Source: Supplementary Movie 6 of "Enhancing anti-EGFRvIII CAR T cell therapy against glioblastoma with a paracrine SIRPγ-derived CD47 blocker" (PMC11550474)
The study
The authors engineer human T cells with a chimeric antigen receptor (CAR) against EGFRvIII, a tumour antigen, or against CD19 as a control. Some versions also secrete SGRP, a SIRPγ-derived protein that binds CD47. They test these cells on glioblastoma lines and in mice.

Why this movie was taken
It belongs to a set of eight Incucyte co-culture time-lapses pairing two target lines with four CAR T cell types. By caption and file order, this one is U251 (sorted EGFRvIII-negative) with anti-CD19-SGRP CAR T cells. The frames carry no label, so the target line and CAR type cannot be confirmed from the image. Single panel, brightfield plus fluorescence, 10X objective. Green: nuclear EGFP in tumour cells, used as a viability reporter. Red: mCherry in CAR T cells. Tumour cells were plated 24 h before the T cells were added. Methods give one image every 4 h for 72 h; no clock or scale bar is printed, and the cell ratio for this movie is not stated.

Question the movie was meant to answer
What happens to the tumour cells and the T cells over time when they are cultured together?

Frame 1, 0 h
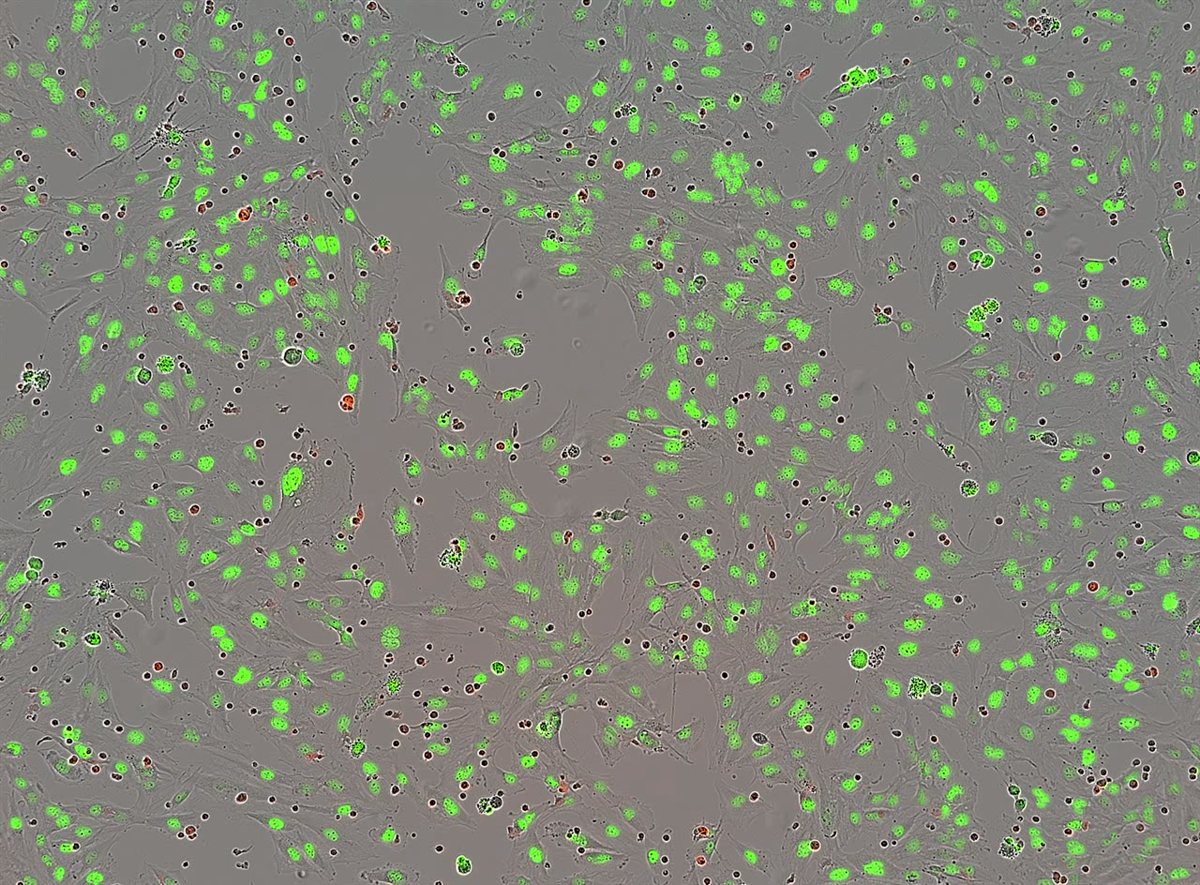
Adherent human glioblastoma cells share this dish with T cells, and the experiment asks whether those T cells can find a reason to kill. By caption and file order, which the image cannot confirm, the targets are EGFRvIII-negative U251 cells and the effectors carry a CAR against CD19, a B-cell antigen that glioma cells are not expected to display. A CAR that binds its antigen normally drives the T cell to form a synapse, release perforin and granzymes, secrete cytokines and divide. Without antigen, that programme should stay mostly off, although native T-cell receptors could still cause some alloreactive killing. Secreted SGRP masks CD47, the "don't eat me" signal read by phagocytes; none were reportedly added here, so it would probably contribute little by itself.

At the start, most tumour cells are spread and attached, with EGFP-filled nuclei, in a monolayer that still has open gaps to grow into. A few are rounded, either dividing or detaching, and some are blebbed and granular, so a little death already exists as background. The T cells are small, round and mostly single or in small groups, without the large clusters typical of strong activation. Only some show clear mCherry, so the rest may be untransduced or dim.

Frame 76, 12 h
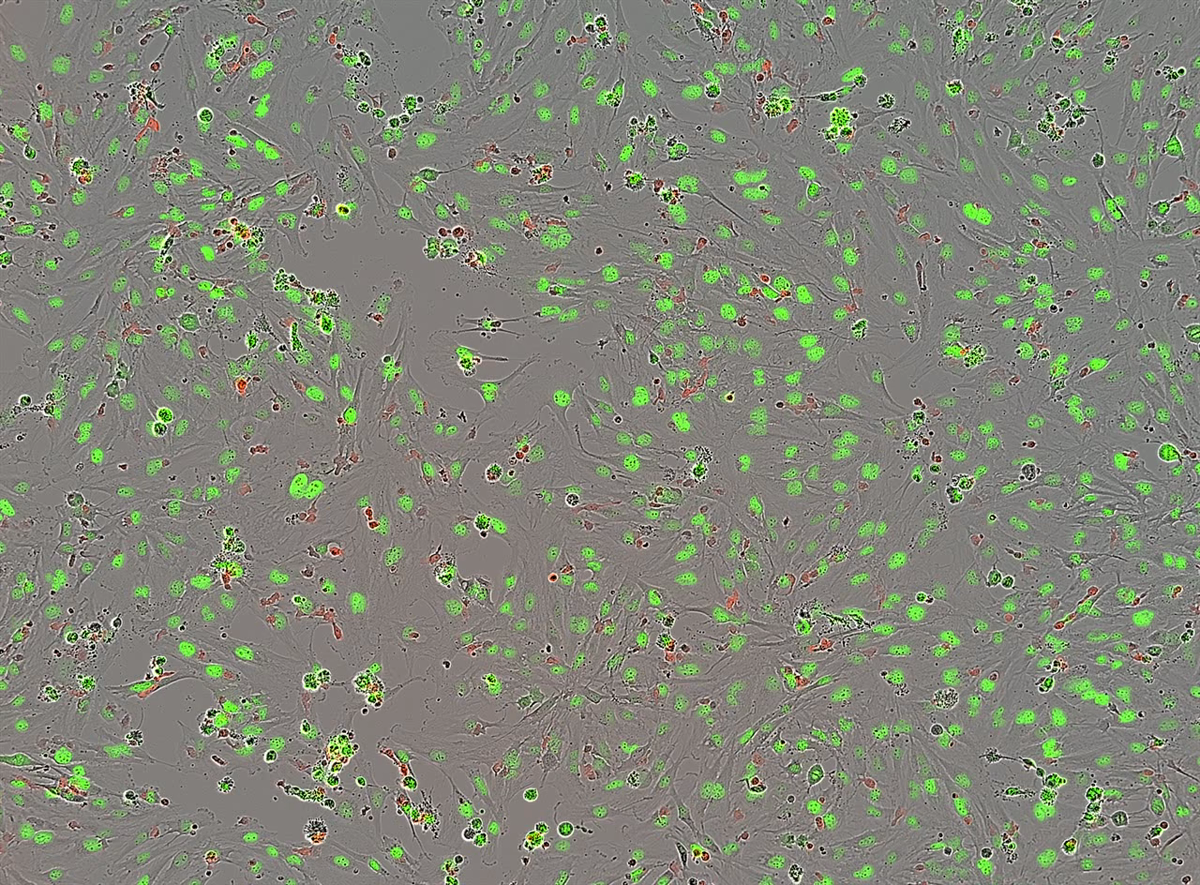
The T cells have gone from settling to engaging. Compact, dark T-cell bodies fall by about 70% within the first 4 h, and mCherry-positive cells appear flattened, elongated and wedged between or against tumour cells. This is the shape of polarised, adherent lymphocytes, probably gripping the glioma surface through integrins such as LFA-1 on ICAM-1. Adhesion alone needs no CAR antigen. Yet in four companion recordings, all captioned as mismatched CAR–target pairs, about half to four-fifths as many compact bodies remain at 12 h, against a fifth here, so the spreading hints at recognition. The mCherry-positive area also grows about fourfold, through spreading, reporter induction or division.

The tumour population is both growing and losing cells. Most nuclei keep their EGFP, and spread cells have extended into several gaps, but the nuclear count rises by 10% at most, less than in any of those companions. By 12 h more tumour cells are rounded, granular and blebbed, often in clumps with mCherry-positive cells, which suggests T-cell-associated death above the initial background, though some smooth round cells may be dividing. Blebbed bodies still hold EGFP, so the reporter lags behind death.

My expectation of a mostly silent programme now looks less secure: alloreactive T-cell receptors or NKG2D-type recognition could explain some killing, or the unlabelled pairing may not be the one assumed.

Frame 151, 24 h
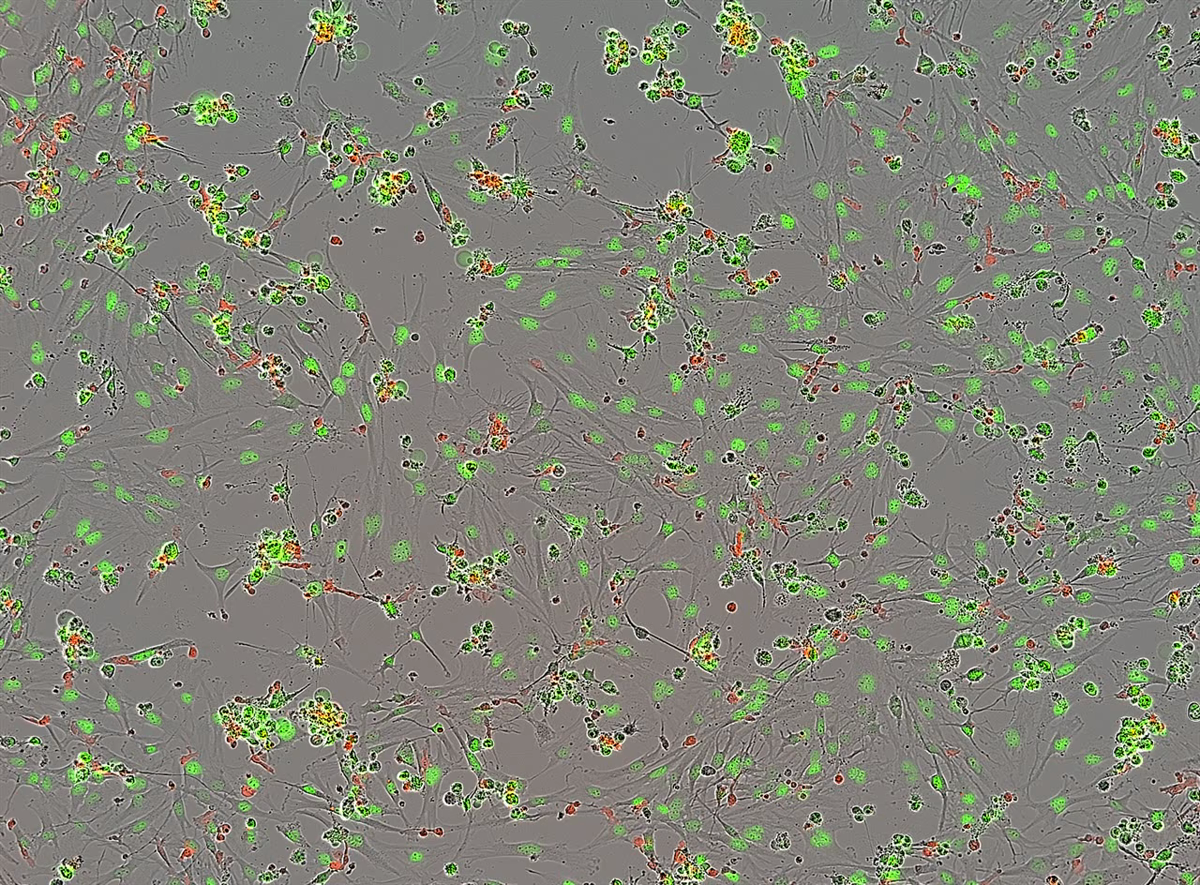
Killing has now overtaken growth, and the tumour monolayer is coming apart. At 16 h it is still largely continuous, but by 20 h and more so by 24 h, spread cells have retracted into thin spindles with long trailing processes, leaving wide bare areas, some where cells had been attached at 12 h. Rounded, blebbing tumour cells gather with mCherry-positive T cells into growing clumps. This probably reflects T cells converging on sites of contact and activating there, although dying cells also stick together.

A few clumps now carry pale, smooth balloons with faint EGFP. These suggest membranes failing after apoptosis (secondary necrosis), or gasdermin-driven lysis downstream of granzymes. Spread nuclei are about a quarter dimmer than at 0 h, a larger fall than in companion cultures, so stress may add to a shared fading or display effect.

Background death or culture conditions alone explain this poorly: four companion recordings captioned as mismatched pairs grow denser over the same 24 h. One is captioned with these same anti-CD19-SGRP T cells on EGFRvIII-positive U251. Unless donor or dose differed, alloreactivity or SGRP alone should have acted there too. A CAR that does find its antigen, meaning a pairing other than the captioned one, is therefore the likelier cause, though these frames cannot confirm it. Many attached cells survive.

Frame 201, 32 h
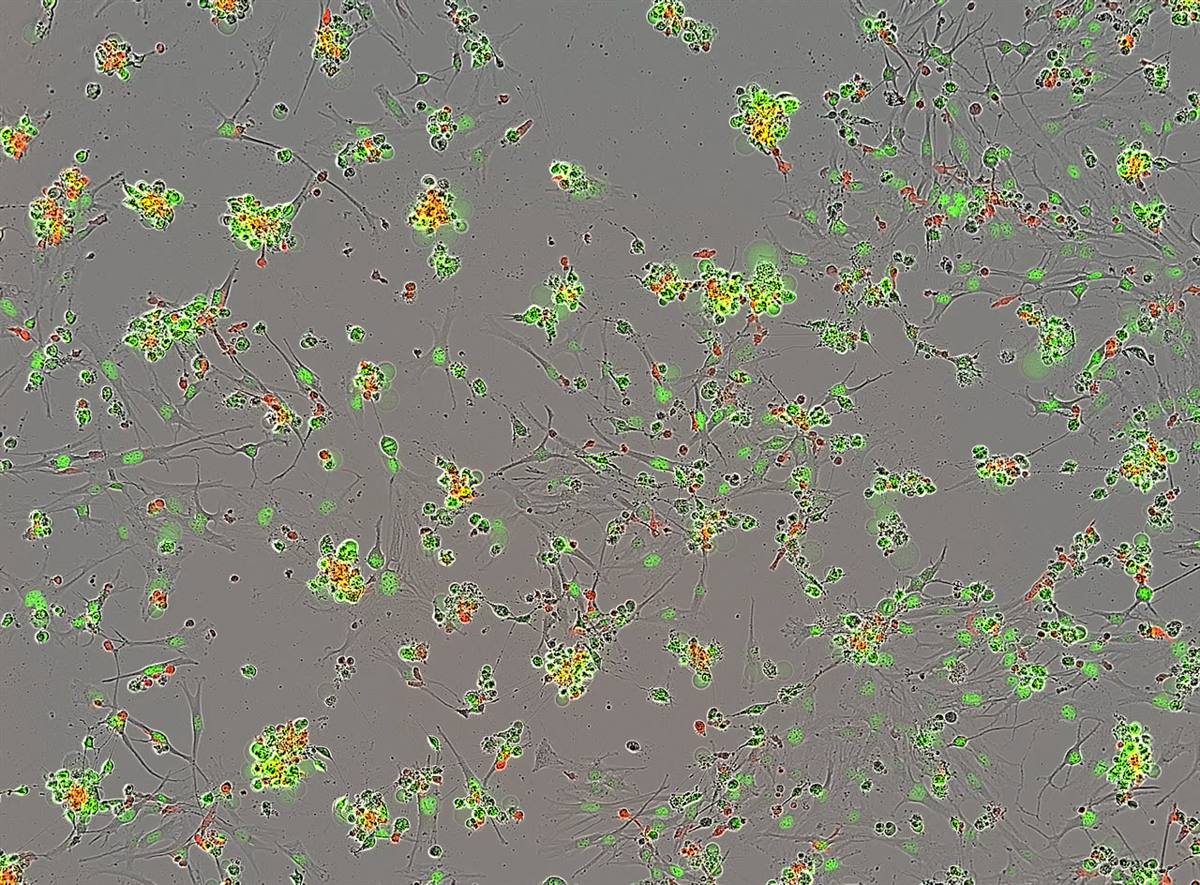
The tumour cells are now losing the monolayer as a sheet: between 24 and 32 h, patches still attached at 24 h thin out and the bare areas join, leaving separate islands. Many survivors are drawn into spindles with long, thin processes, as expected when neighbours die and adhesions fail, though T-cell cytokines such as IFN-γ and TNF could add stress. "Many attached cells survive" now holds only for those islands.

The clumps have become compact, with dense mCherry signal, often centrally, and rounded EGFP-positive bodies around it. The T cells are probably held together by LFA-1–ICAM-1 contacts and local cytokine signalling. The total mCherry-positive area grows by about a quarter over these 8 h, so crowding alone does not explain the signal; T cells may be dividing there, or activation may be raising reporter expression. Where the two reporters overlap, cells are probably stacked rather than fused. More pale balloons beside clumps suggest continuing lysis.

Such widespread loss, while the companion cultures captioned as mismatched pairs remain dense, weakens background alloreactivity further and favours CAR recognition, without proving it.

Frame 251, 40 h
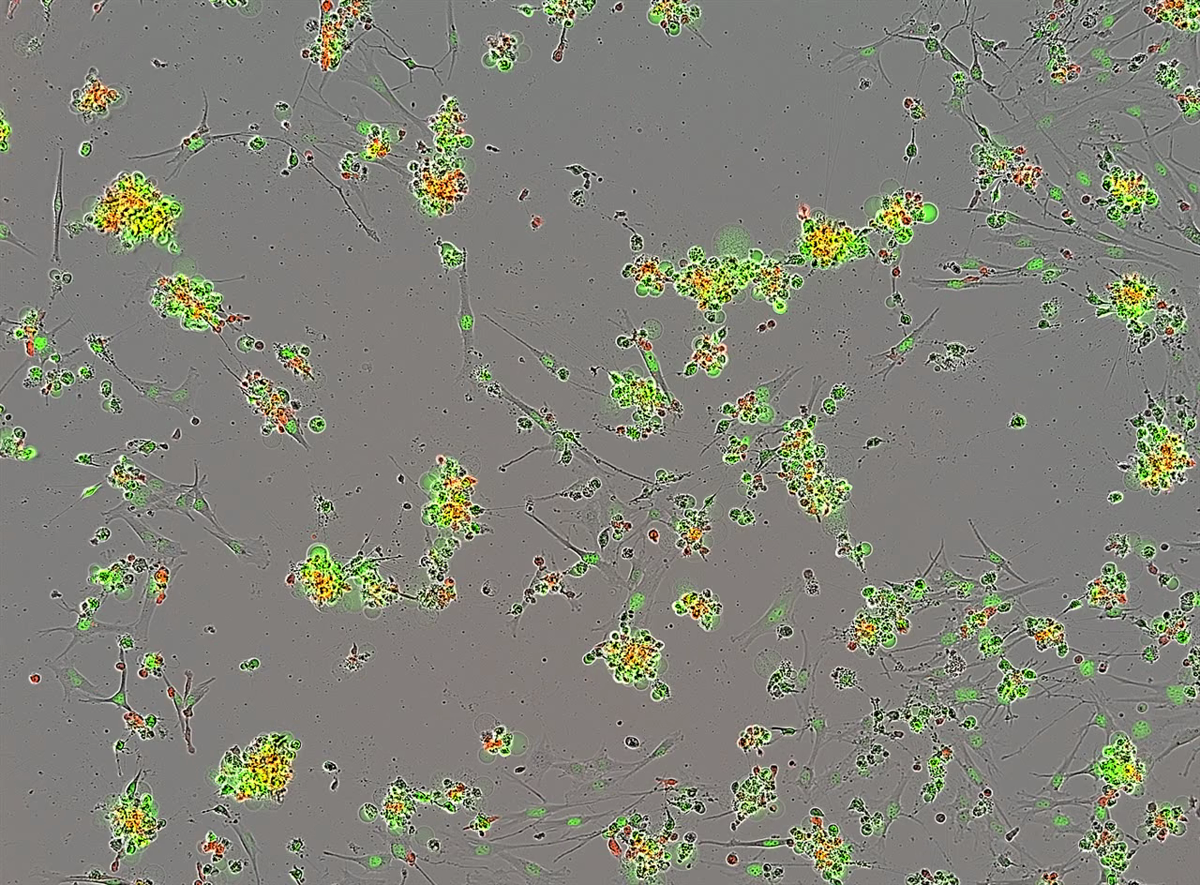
The T cells are gathering into fewer, larger aggregates as the attached tumour population keeps shrinking. At 32 h many elongated mCherry-positive cells still threaded through the tumour islands; by 36 h more sit in knots, and by 40 h few remain free, while bare ground has spread through the centre and into the edge of the dense island. Recruitment into clumps, and merging of clumps that have lost their anchorage, probably explains their growth better than the T-cell division I suggested at 32 h, since total mCherry does not clearly rise.

Dying tumour cells appear to be at different stages of lysis. One balloon beside a clump is filled with bright EGFP, suggesting the nuclear protein has escaped into a swollen cell that still holds it; paler balloons have probably leaked theirs. Survivors, mostly aligned spindles with EGFP-positive nuclei, persist in the remaining islands, perhaps because clumped T cells now patrol less ground, or because these cells resist killing.

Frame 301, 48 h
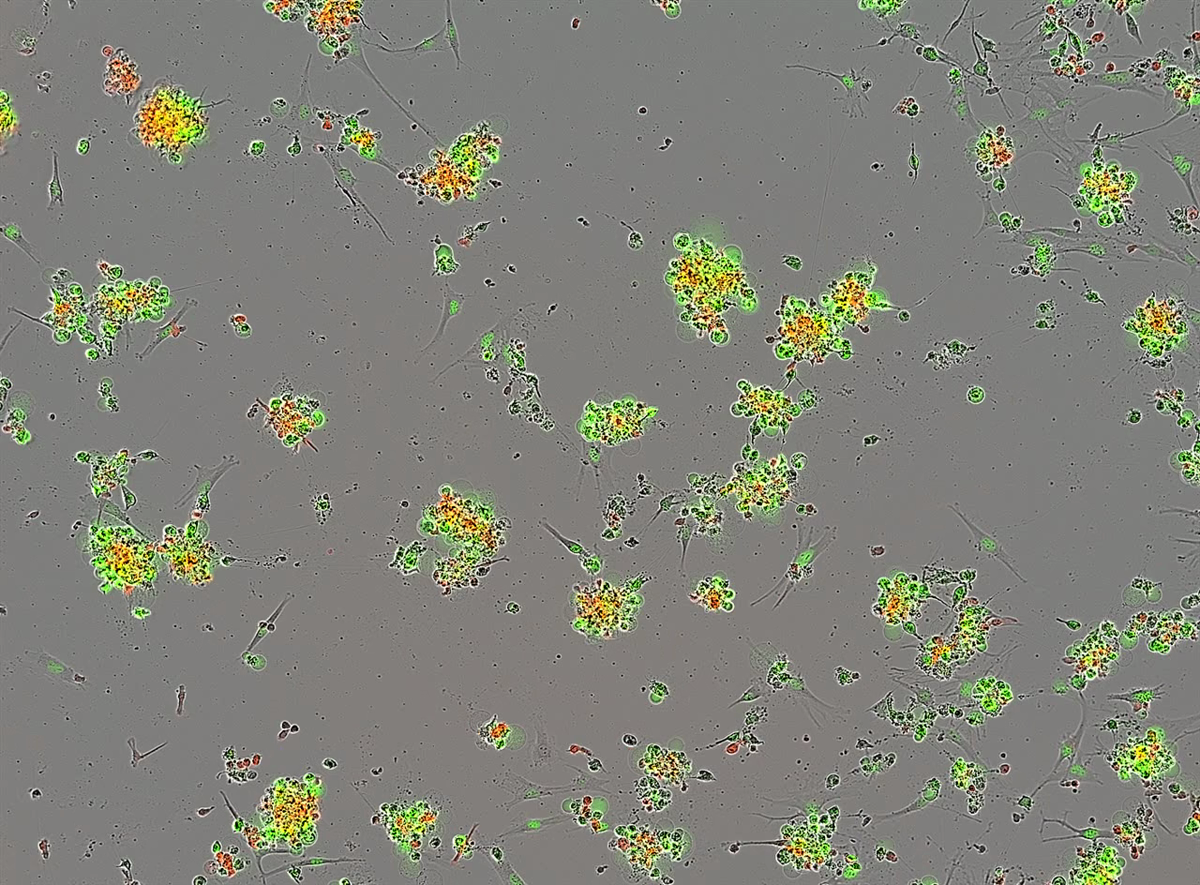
The tumour population is losing its last strongholds: both dense islands thin markedly by 48 h, leaving mostly isolated spindles and short strands. This weakens my 40 h suggestion that survivors are spared because clumped T cells patrol less ground. The remaining mCherry-positive cells at the islands, soluble cytokines or damage begun earlier could all finish the job. Survival is still uneven: one spread cell near the centre keeps its EGFP-positive nucleus and its attachment from 40 to 48 h, even with granular bodies and a little mCherry against it.

The aggregates now behave as loosely anchored units. A chain of clumps rounds into one mass by 44 h, and others shift position or pair up by 48 h, probably as attached tumour cells stop tethering them and cell–cell adhesion pulls them together. Some may have drifted in or out of view. Their EGFP stays bright, but in packed, blebbed, ballooning cells this probably overstates viability.

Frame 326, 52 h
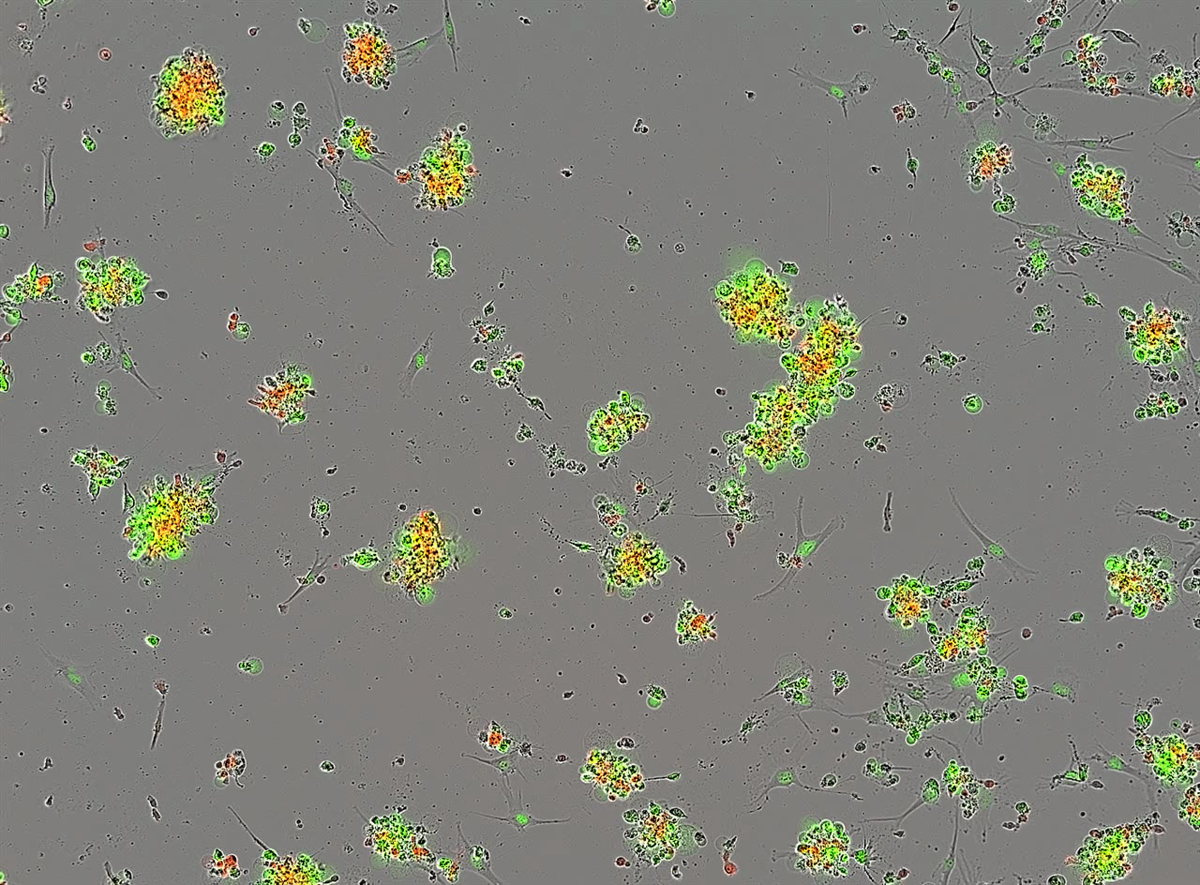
The aggregates are now fusing into larger masses, probably by local pulling rather than drift. Near the centre, five neighbouring clumps, some linked by stretched cells at 48 h, close up into one continuous chain. Elsewhere, two adjacent pairs each round into a single mass. Small bodies nearby barely move, which argues against fluid carrying everything along. Contractile bridging cells, crawling T cells and cell–cell adhesion could each draw the clumps together. The mCherry signal is regrouped without obviously increasing, so these larger masses still need not mean T-cell division.

Killing or delayed death continues outside them: several spread cells with EGFP-positive nuclei beside the central clumps have retracted or broken into granular bodies, leaving beaded process remnants. The spread survivor noted earlier stays attached and has reshaped its processes, despite a small mCherry-positive cell still touching it. Contact alone therefore does not guarantee rapid killing; that T cell may be exhausted, or the target resistant.

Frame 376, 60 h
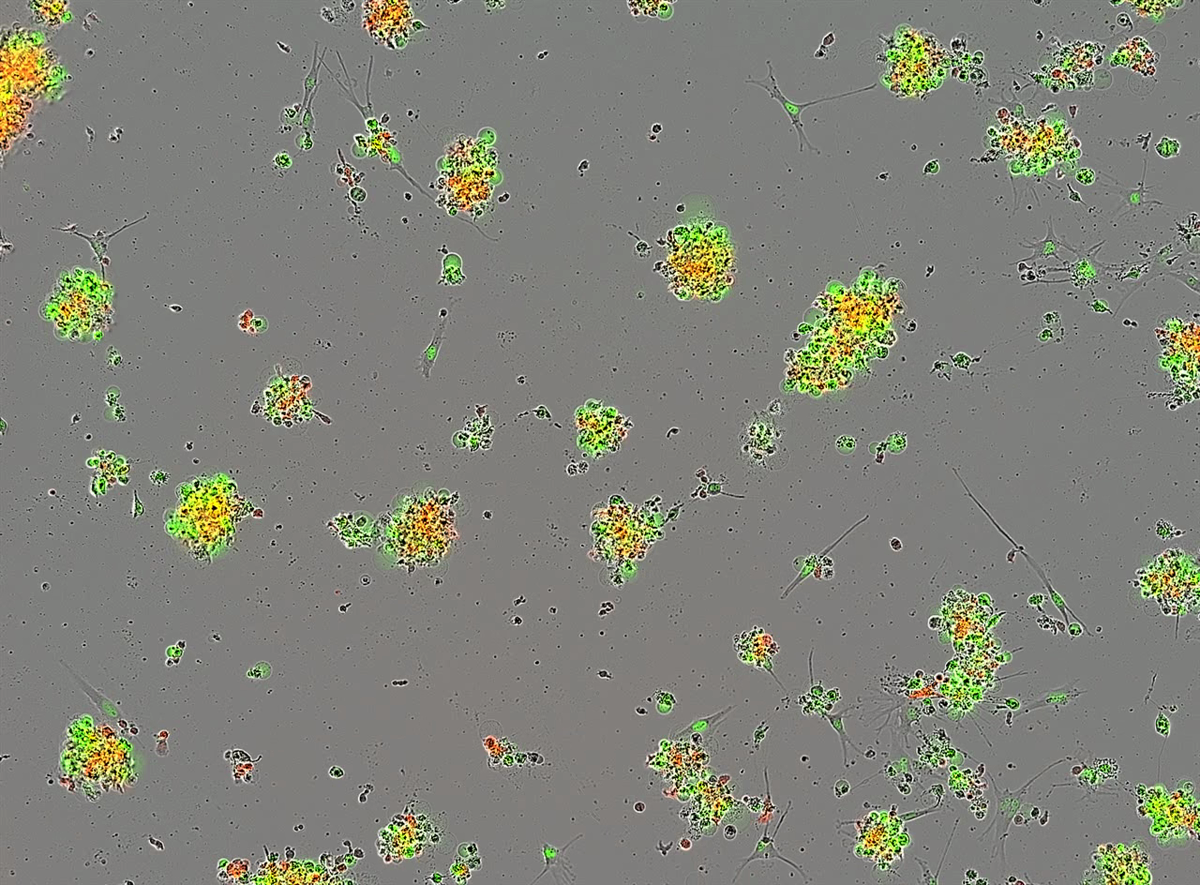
The aggregates now behave as soft, weakly anchored masses that can separate as well as join. The central chain, which I read as closing up at 52 h, splits by 56 h: its upper clump rounds off and moves away while the rest compacts, so those contacts were not yet cohesive. Elsewhere two clumps meet by 56 h and form one ball by 60 h, as cell–cell adhesion and cortical tension would produce. Whole clumps also enter or leave the view within 4 h, so drift or rolling matters more than I allowed, alongside local pulling.

The attached tumour cells keep thinning, especially in the upper-right network, although some survivors stretch processes onto aggregates. The long-tracked survivor seems to round up at 56 h, yet an EGFP-positive spindle occupies its place at 60 h. It may have retracted and re-spread, or another cell may have moved in. The mCherry signal stays concentrated in clumps, with no clear sign of T-cell expansion.

